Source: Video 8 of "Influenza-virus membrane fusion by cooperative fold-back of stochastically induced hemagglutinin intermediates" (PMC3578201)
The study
The authors film single influenza virus particles on an artificial, supported lipid bilayer in a flow cell, lower the pH, and compare viruses with different hemagglutinin (HA, the viral fusion protein) sequences. No cells are present.

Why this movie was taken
It is one of a set of films of HA variants at pH 5.5. The particles are recombinant A/Udorn/72 virus whose HA carries D112A in the HA2 chain, replacing an aspartate that contacts the fusion peptide in its pre-fusion pocket. Particles are labelled with the lipid dye R18 at a self-quenching concentration; R18 brightens when it is diluted into another membrane. Fluorescein-streptavidin on the bilayer reports the pH change: its signal drops when acidic buffer arrives. Both dyes are excited together; the frames are greyscale, a single panel. The bilayer contains the receptor ganglioside GD1a. Low-pH buffer flows continuously; 23°C. Film runs from the pH drop (0 s) to 35 s, 21 frames, played at 20× real speed. Illuminated area about 160 µm across; no scale bar or clock.

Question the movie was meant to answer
How do the position and R18 signal of individual particles behave over time after the pH drop?

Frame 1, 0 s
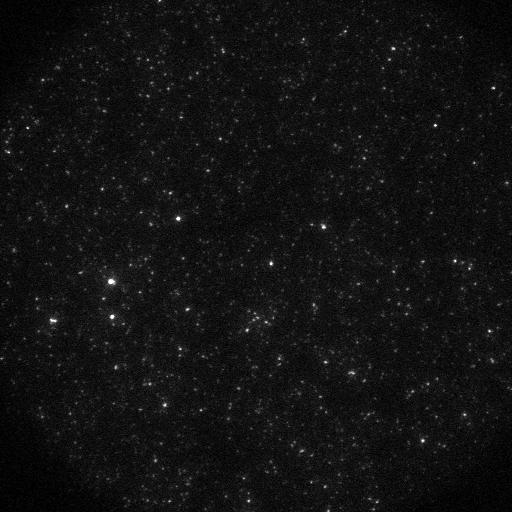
Influenza particles sit on the bilayer, each held by many weak contacts between HA and the sialic acids of GD1a, which stands in for a cell-surface receptor. HA is a spring-loaded trimer: at neutral pH, each HA2 fusion peptide is tucked into a pocket near the base of the stem. From other work, acid loosens the HA1 heads and frees the peptides, which insert into the target membrane; several neighbouring HAs must then refold together to pull the two membranes into hemifusion, when outer leaflets merge and lipid mixes. D112A removes a contact holding the peptide in place, so release should be easier and fusion probably faster. R18 escaping into the bilayer would report hemifusion as a sudden brightening and spreading cloud, though not pore opening; drifting particles would report loose, rolling attachment under flow.

At the pH drop, most particles appear still unfused: hundreds remain compact, faint points, as expected for quenched R18, with no obvious broad dye clouds around them. The few much brighter spots and the loose cluster are probably aggregates or particles carrying more unquenched dye, although very early fusion cannot be excluded. A single frame cannot show whether particles are moving, or how far fluorescein has dimmed.

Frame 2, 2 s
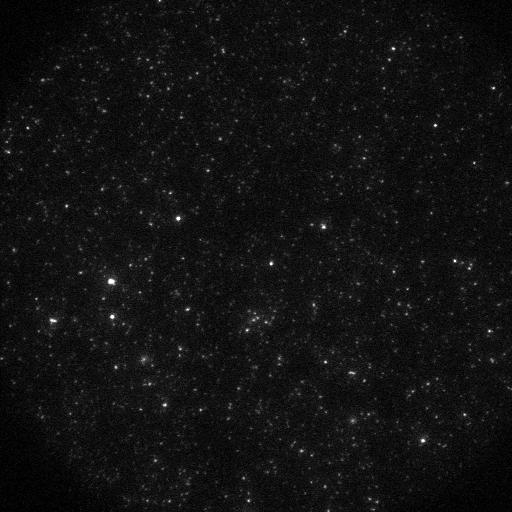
The first particles have probably begun hemifusing within 2 s of acidification. In the lower half of the field, two sites that held at most a faint point now carry a bright spot with a soft halo, one of them where a dim particle already sat; a few others brighten more weakly, one of them inside the loose cluster. R18 would look like this if it were escaping a particle, losing its self-quenching and diffusing into the bilayer; a halo about 2 µm wide fits lipid diffusion over a second or two. A newly arrived bright aggregate is less likely, because the signal is diffuse.

For this to happen so early, a few neighbouring HAs at each contact must already have released their fusion peptides and refolded. That fits the looser peptide pocket expected of D112A, though so few events cannot establish a rate.

Nearly all other recognisable particles, including the bright spots and loose cluster, stay within a fraction of a micrometre of their places, so they are held firmly against the flow rather than rolling. By contrast, in the X31 wild-type film about a third of comparable particles leave their places in 2 s. Only the faintest points are too noisy to judge.

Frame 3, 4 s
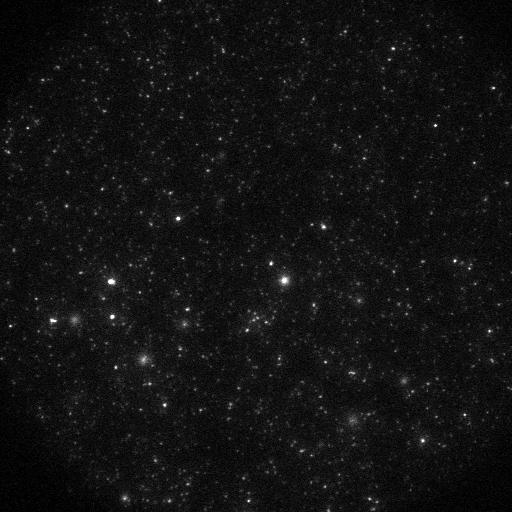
Hemifusion is now spreading through the population, one particle at a time. About a dozen new R18 clouds have appeared within 2 s, half of them conspicuous, at scattered sites rather than as a front. Each contact probably waits for its own group of neighbouring HAs to release their fusion peptides and refold together, so the particles fire independently.

The clouds look like different stages of dye release. Beside the loose cluster, a site with no obvious particle at 2 s now has an intense core and a tight halo, probably a well-quenched particle that has only just joined the bilayer and still holds much of its dye. Elsewhere the clouds are faint and several micrometres wide, as if the dye has already drained outward. The two sites seen at 2 s have both broadened, which supports hemifusion over arriving aggregates.

The cluster and the old bright spots stay put without clouds, so they remain attached and apparently unfused. In the wild-type Udorn film, comparable flares do not appear until about 6 s, so these early events favour faster firing by D112A, within the few seconds of uncertainty in when each film's acid arrives.

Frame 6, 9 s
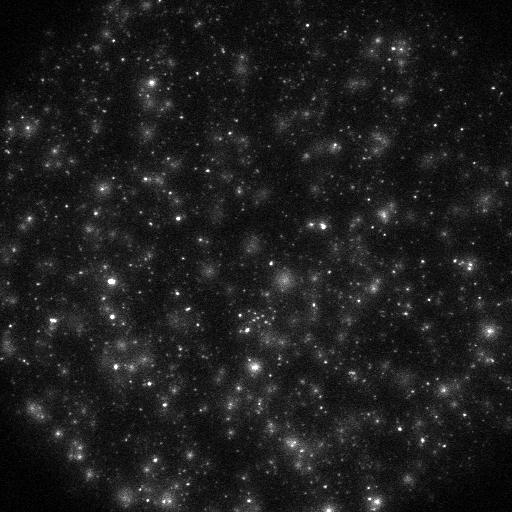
Hemifusion has gone from scattered early events to the dominant behaviour: about a hundred conspicuous R18 flares have now occurred across the bilayer, and the rate is still climbing. The slow start followed by this surge suggests a multi-step wait, as expected if several neighbouring HAs must each release a fusion peptide before refolding together; delayed arrival of full acidity could also contribute.

The intense site near the loose cluster supports the earlier reading of a newly joined particle. Its core has drained away, leaving a cloud about 4 µm wide. Isolated clouds widen as if R18 diffuses at roughly 0.3-0.4 µm²/s, slower than the 1-5 µm²/s usual for lipid probes in fluid supported bilayers (PMC4704007); a viscous bilayer would do this, as would a particle that goes on leaking dye into the middle of its cloud. Below the cluster, another particle released dye by 7 s and still has a bright core. Because old clouds fade and overlap, visible clouds undercount total events.

Many faint points and the brightest compact spots hold position without halos, so they remain attached. Several points in and around the cluster have brightened but stay compact. Nearly nine in ten of the bright compact points across the field sit where a particle was visible at 0 s, so restricted dye release or partial dequenching is more likely than new arrivals.

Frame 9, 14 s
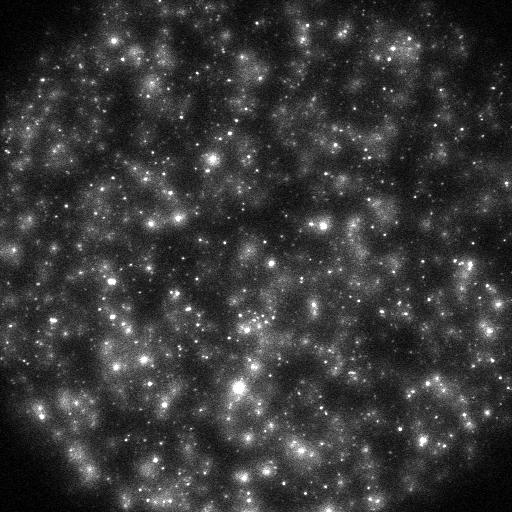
Hemifusion is running at its fastest, and the bilayer is now filling with viral dye. About 25-30 conspicuous flares open per second across the field between 9 and 12 s, with the first sign of a decline by 14 s, so many contacts seem to complete their HA activation and cooperative refolding in this window. Clouds from neighbouring particles have merged into broad, patchy glowing areas, and the cloud above the loose cluster has nearly dissolved into them. Acid should dim fluorescein, so this rising background is best read as R18 accumulating in the bilayer. It hides the weakest new events.

Particles still fire individually: below the cluster, one flares by 12 s and is brighter and wider at 14 s, probably because dye is dequenching faster than it drains. Its neighbour, already releasing at 9 s, still holds a bright core. Such slow emptying suggests a narrow lipid connection or an aggregate firing in stages. Several particles within the cluster have also begun to brighten above their surroundings.

Some old bright spots now carry halos, so probably they were waiting rather than unable to fuse. Others remain compact, and recognisable particles keep their places, showing firm attachment despite flow.

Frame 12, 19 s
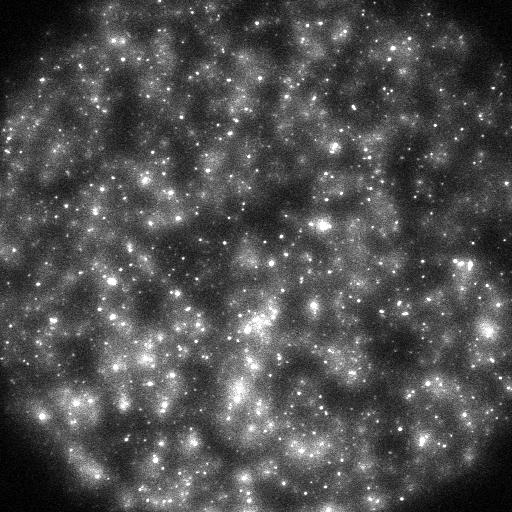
Hemifusion is still recruiting late particles while earlier ones drain, but fresh flares now come at about half the peak rate, probably because the readiest particles have already fired. The loose cluster, largely a set of separate points at 14 s, gains haze by 16 s and by 19 s shares one bright cloud, so several of its particles have probably released R18. This shows that many were waiting rather than unable to fuse. Their near-coincidence may be chance in a dense group, not one particle triggering another.

The flare below the cluster softens from a compact core into a broad cloud by 18 s, as dye leaves faster than dequenching replenishes the signal. A site near the right edge, which had already flared once at 5 s, flares again by 16 s and keeps a strong core, so it probably holds more than one particle. Another in the lower left flares only at 18-19 s, so waiting times remain widely spread.

The background keeps rising, yet some patches about 10 µm across stay dark. They held less than half the usual density of visible particles at the start, and their borders fade over several micrometres, so they are best explained by few local donors and slow lipid diffusion rather than gaps in the bilayer. Many compact points, including several of the old bright spots, hold position, so attachment remains firm and some particles may still be unfused.

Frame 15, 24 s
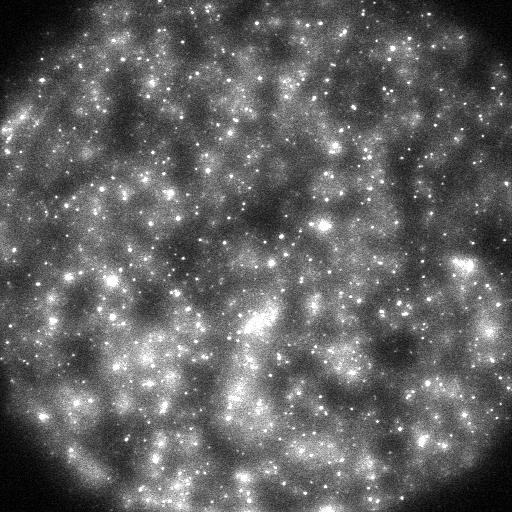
Stragglers are still hemifusing as earlier particles finish emptying. In the lower left, the particle that flared at 19 s loses its sharp core over the next few seconds, leaving a haze about 5 µm wide: most of its visible R18 has probably passed into the bilayer. A nearby particle brightens by 21 s and is already blurring by 23 s, while another flares only at 24 s. Emptying takes seconds, but waiting ranges from about 2 s to over 20 s, so HA activation and cooperative refolding, not dye escape, probably set the spread. New flares are down to about a third of their peak rate, as expected when a finite pool of responsive particles is being used up.

Near the right edge, two or three separate points merge into one bright patch by 21 s. Like the loose cluster, they were probably delayed rather than inactive.

Dye has filled more of the bilayer, and the dark patches are brightening too, slowly and with borders that grade over several micrometres. Dye is therefore probably reaching them from neighbouring clouds, with no need for a barrier. Many compact points stay fixed without halos, so they remain attached and possibly unfused.

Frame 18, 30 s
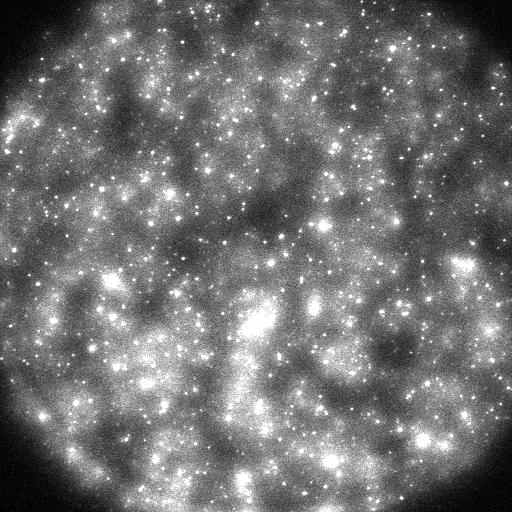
Hemifusion is still going on at 30 s, now most conspicuously in crowded groups. The loose cluster widens at every step, and its smaller neighbour to the right brightens by 30 s. The cluster's centre is now close to the recording's ceiling, so widening is the safer evidence of continued release. Its R18 signal has grown for more than ten seconds, too long for one particle emptying in a few seconds, so cluster members are probably firing in turn, with dye dequenching faster than it drains. Restricted diffusion beneath packed particles could add to this.

Single late events continue too, at less than a quarter of the peak rate: near the bottom, a site flares at 28 s and is larger with a halo at 30 s, and of two neighbours at lower right, one widens its halo and the other gains one from 26 s. At 30 s a particle left of the cluster, on the edge of a dark patch, flares abruptly after waiting almost the whole film. By contrast, a bright spot on the left at 24 s blurs by 26 s and has lost its core by 28 s, leaving faint haze, which fits rapid emptying better than detachment.

The dark patches remain but are gaining on their surroundings, which fits slow inflow of lipid dye. Many compact points still hold position, attached but with no clear release, so any non-fusing fraction remains unresolved.

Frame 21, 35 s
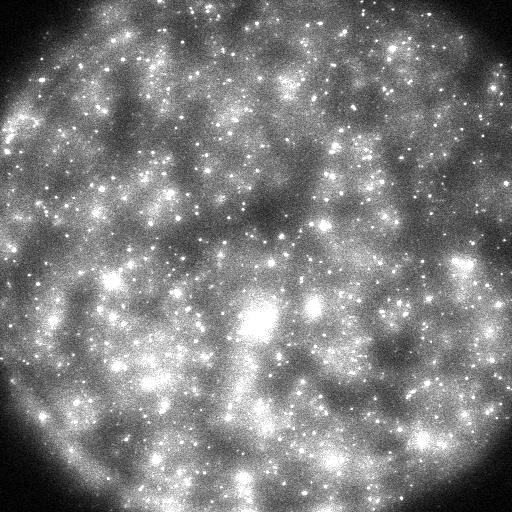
Late particles are still hemifusing as the film ends, so 35 s does not capture the whole distribution of waiting times, although fresh flares are now only about a tenth as frequent as at the peak. Left of the loose cluster, the particle that flared at 30 s becomes a diffuse patch by 32 s and is almost gone by 33 s. This is rapid R18 escape through a lipid connection rather than detachment, which would leave no patch. Another cloud opens in the upper half from 32 s, and a faint point on the left gains a halo only at 33-35 s.

The lower-right pair and the site that flared at 28 s are losing their sharp cores to haze. The loose cluster becomes broader and rounder; its centre is too bright in this recording to tell whether its supply of dequenched dye still exceeds drainage.

The particle left of the cluster spilled its dye at the edge of a dark patch, which brightens as the cloud spreads, so the bilayer there takes up and carries lipid. Other patches are filling more slowly. Most of the brighter particles seen at 0 s are still in place, so attachment stays firm, but unchanged points could be unfused particles or residual dye. In the wild-type Udorn film the flares peak about 5 s later, which supports faster firing by D112A.

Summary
Influenza particles bind GD1a in the bilayer through many HA contacts. From other work, acid frees HA2 fusion peptides to insert into the target membrane, and several neighbouring HAs then refold together (PMC4755761), bringing the outer leaflets into hemifusion. R18 reports that lipid mixing, but not pore opening.

At 0 s, the particles were mostly faint, compact and apparently unfused. The first probable R18 clouds opened by 2 s, about a dozen more by 4 s, and about a hundred conspicuous flares had occurred by 9 s. Particles at scattered sites fired separately. Isolated ones typically brightened, spread and lost their cores within seconds, while waiting times ranged from about 2 s to more than 30 s. Flares were most frequent at about 9-12 s and roughly ten times rarer by the end. By 14 s, released dye was merging into a patchy background. The loose cluster joined into a shared cloud at 19 s and kept widening until the end. This fits a variable wait for HA activation and cooperative refolding, followed by faster dye escape.

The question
Particles stay in place and release R18 one by one after variable waits. Of about 440 brighter particles, 98% held position over the first 2 s, and about nine in ten of the brightest can still be matched close to their starting places at 35 s. Rolling is therefore rare, as in the wild-type Udorn film and unlike X31 wild type, where about a third left their places in 2 s; only the faintest points cannot be judged. R18 behaviour differs: many sites flare and drain, as beside the cluster between 4 and 14 s and below it between 14 and 24 s; some old bright spots gain halos late; others stay compact. Roughly half of the brighter starting particles gave a clear local rise, and many flares came from sites too quenched to see beforehand. A neutral-pH film of X31 wild type shows almost no such flares.

Compared with the wild-type Udorn film, D112A flares start earlier (about 2 s against 6 s) and peak earlier (9-12 s against 14-18 s). This supports faster hemifusion, but rests on one film of each, site counts rather than tracked particles, and a time zero uncertain by a few seconds. Overlapping clouds prevent full counting, and compact points may be unfused or partly emptied.

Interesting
1. The loose cluster gains signal from about 9 s until its centre nears the recording's ceiling at about 24 s, and widens to 35 s, far longer than most single particles take to drain. Members may fire in turn, or crowding may restrict lipid escape. I am confident of the growth, but not its cause. Bleaching and recovery within the cluster would test restricted diffusion; labelling particles with different dyes would show sequential firing.

2. Many compact points persist, and some are brighter by 14–35 s without wide halos. About three-quarters or more of the bright ones sit where a particle was already visible at 0 s, so most are not new arrivals. They could be stalled or restricted hemifusion, or inactive particles. Confidence between these is low. A second, viral-content dye would reveal pore opening.

3. Several dark patches about 10 µm across lag behind their surroundings. They began with less than half the usual density of visible particles, have gradual borders and fill slowly, one of them brightening as a particle at its edge released dye. Few donors and slow diffusion probably explain them: isolated clouds spread at about 0.3-0.4 µm²/s, so lipid moves only around 6-7 µm in 30 s. Confidence is moderate. A bilayer lipid dye would exclude gaps, and photobleaching would measure mobility.

